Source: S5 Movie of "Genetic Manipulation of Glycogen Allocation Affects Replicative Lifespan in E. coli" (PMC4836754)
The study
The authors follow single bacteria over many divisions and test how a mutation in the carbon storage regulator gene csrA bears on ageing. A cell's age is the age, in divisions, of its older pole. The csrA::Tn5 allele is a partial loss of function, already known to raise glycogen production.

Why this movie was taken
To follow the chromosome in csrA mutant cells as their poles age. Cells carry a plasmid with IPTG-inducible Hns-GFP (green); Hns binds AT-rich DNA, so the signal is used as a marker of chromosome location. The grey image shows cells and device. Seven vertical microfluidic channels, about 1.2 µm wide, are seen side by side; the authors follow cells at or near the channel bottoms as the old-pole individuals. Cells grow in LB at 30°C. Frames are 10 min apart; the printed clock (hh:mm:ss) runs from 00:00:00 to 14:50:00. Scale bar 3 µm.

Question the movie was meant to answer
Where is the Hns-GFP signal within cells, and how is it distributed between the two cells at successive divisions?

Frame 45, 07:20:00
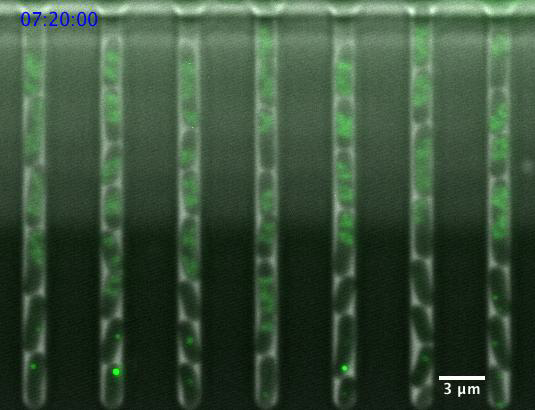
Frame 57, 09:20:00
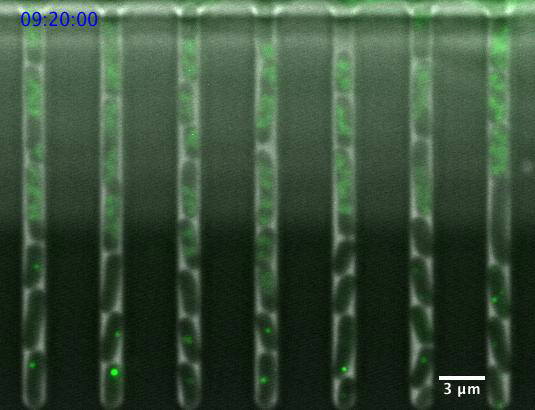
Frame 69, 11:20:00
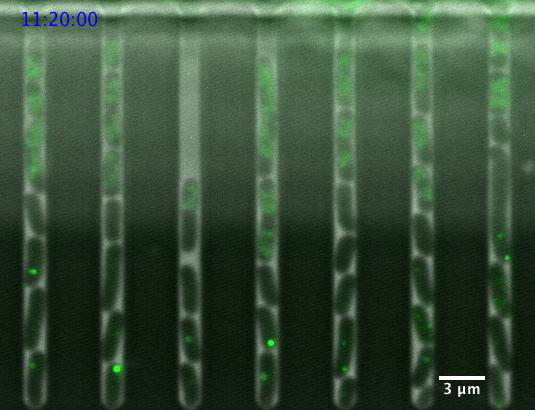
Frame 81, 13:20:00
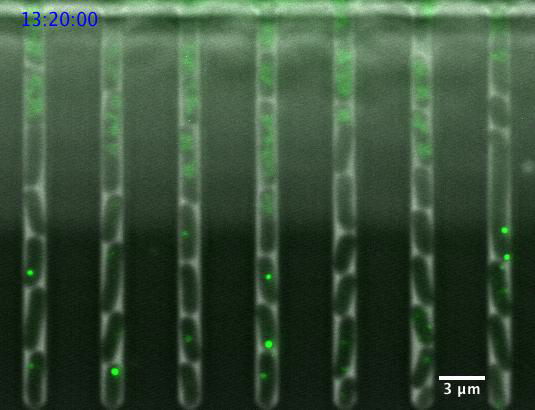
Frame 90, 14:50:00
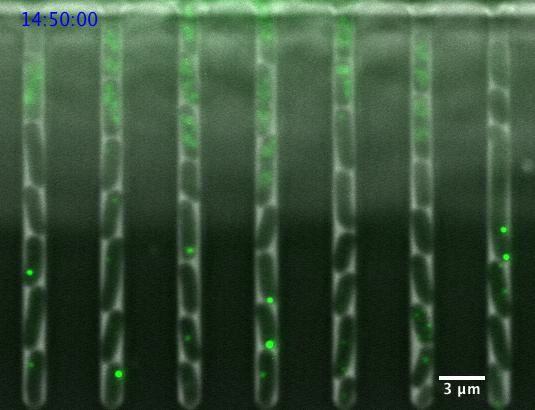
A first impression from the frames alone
A long-dark stalled cell regains patchy, distributed Hns-GFP. Seen: this cell was almost unlabelled when cut off at about 02:30-02:50. From about 09:00 it shows several weak specks, and by 11:00-14:50 it has a patchy signal along much of its length, without obvious growth. Its neighbours on the exit side stay darker. This differs from the single sharp focus of other stalled cells. Inference: residual transcription from the plasmid may continue without a visible nucleoid, with Hns-GFP binding leftover DNA or plasmid, or glycogen may be breaking down so that protein can re-enter. Autofluorescence of a dying cell could also explain it. If synthesis is real, these cells are neither dead nor fully emptied of template.

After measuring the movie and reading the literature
One dark, stalled cell slowly lights up again
One non-growing bacterium out of 24 examined, dark for over four hours after it seemed to have lost its chromosome, slowly regained fluorescence along most of its length, perhaps because it was still making the labelled protein from a plasmid, though that cause was not tested.

What is not tested comes first: nothing in these data blocks synthesis, images the plasmid or stains DNA in this cell, and no unlabelled strain was filmed in green. The cause stays an inference.

What is seen is one cell, 1 of 24 stack regions examined. When a csrA old-pole cell makes its last division, its nucleoid goes to the daughter and the sister left behind is dark. In channel 6 such a cell is sealed at about 02:30 without visible green. Its signal stays flat until about 07:00, two hours before the first reader placed the onset, then climbs from 2.9 to about 14 by 12:30. The gain is spread: 85% of interior pixels rise in green minus grey, against 1-11% in seven of eight other dark cells and 33% in the eighth. The cell had lengthened by about a sixth while dark, and by about 7% more while brightening.

Several measurements go against a strong story. The inner neighbour also drifts up in raw green, though not in green minus grey, so a local optical contribution is possible. The patches look fixed, but dark control cells give equally high pattern correlations, so that says nothing about DNA binding. The contrast with single-focus cells is weaker in full-resolution green than in the block-compressed colour.

Gain after darkness is not confined to this cell: five regions, including this one, gain more than 6, the others mainly as foci, but only two gain more than 5 in raw green. A focus in a dark cell is also visible, undiscussed, in published Fig 4A. In the GlgA-GFP movie, 13 of 22 tracked cells gain at least 1.4-fold after their last septum, often while still lengthening; 9 of 22 do not. So continued production from the plasmid is the simplest account, at about 55%. It agrees with known biology: E. coli stripped of its chromosome expresses plasmid genes for days (PMC7104398), and high-copy plasmids sit in nucleoid-free poles and are shared at random (PMC3902917).

The first reader's residual-expression idea is thus plausible. Binding to leftover DNA is open; glycogen breakdown is unsupported, since little protein was there to redistribute. Autofluorescence, a hidden chromosome fragment, release of old GFP and a local optical change each remain possible.

The paper does not report this. Its Hns-GFP quantification is per division and its Hoechst test ends at 192 min. The value is a caution from one cell: dark for Hns-GFP need not mean dead. Blocking synthesis after stalling, with an unlabelled strain alongside, would decide it.

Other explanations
1. Chromosome fragment or compact chromosome below detection, relabelled by new Hns-GFP (about 20%; also needs synthesis, so it overlaps the main reading). For: elongation after sealing. Against: no visible remnant. S9 Fig stops at 192 min and is a different experiment. Not excluded.
2. Autofluorescence of this cell (about 15%). For: single cell, no unlabelled green control. Against: 23 other regions lack a spread gain of this size; the cell is no paler than its neighbour 6d (31.6 vs 31.5 grey at frame 88).
3. Release or maturation of existing dim GFP (about 10%). Ordinary maturation takes much less than 4 h (established knowledge); release from aggregates is not excluded.
4. Local focus, halo or compression (about 10%, raised). For: raw green of neighbour 6b rises +3 to +7; the right-edge spot lies by the halo; chroma blocks are visible. Against: green minus grey is flat in 6b, while 85% of pixels gain in 6c.
5. Bleed-through from neighbours (under 3%): the outward neighbour stays at 4-5; 6b has only a steady focus.

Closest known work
Nearest opened: PMC7104398. E. coli SimCells whose chromosome was destroyed go on making plasmid-encoded mCherry, with circuits active for about 10 days. Same: non-dividing chromosome-free cells gain plasmid-encoded fluorescent protein. Differs: engineered DNA loss, inducible reporter, no Hns, no ageing or glycogen. In our cell neither DNA loss nor synthesis is proven.
PMC3902917 (opened): high-copy plasmids occupy nucleoid-free space, mostly poles, and partition randomly. Could explain cell-to-cell variation; plasmid type not known to match.
PMC4836754 (opened; source): dark stalled cells reported, late regain not.
PMC5543166 (abstract) and PMC6147132 (abstract): minicell biosensors; minicells as damage disposal. Related only.
Left as new: one csrA old-pole cell that, after more than 4 h dark, regains spread Hns-GFP.

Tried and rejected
Withdrawn from my first draft: fixed patches as evidence (dark controls correlate as highly); the strong contrast in focus share (0.17 vs 0.61-0.86), which weakens to 0.45 vs 0.53-0.55 in full-resolution green; 'several-fold' S3 rises from fixed boxes, which mixed in cell growth and passing cells. Tracked cells give 13 of 22 at 1.4-fold or more and 3 of 22 at 3-fold or more.
Rejected as main cause: global exposure or drift (most control cells fall in raw green); bleed-through; visible nucleoid remnant. Not fully rejected: local optical change (6b).
Searches found no anucleate csrA paper beyond the source and no closer time-lapse case.

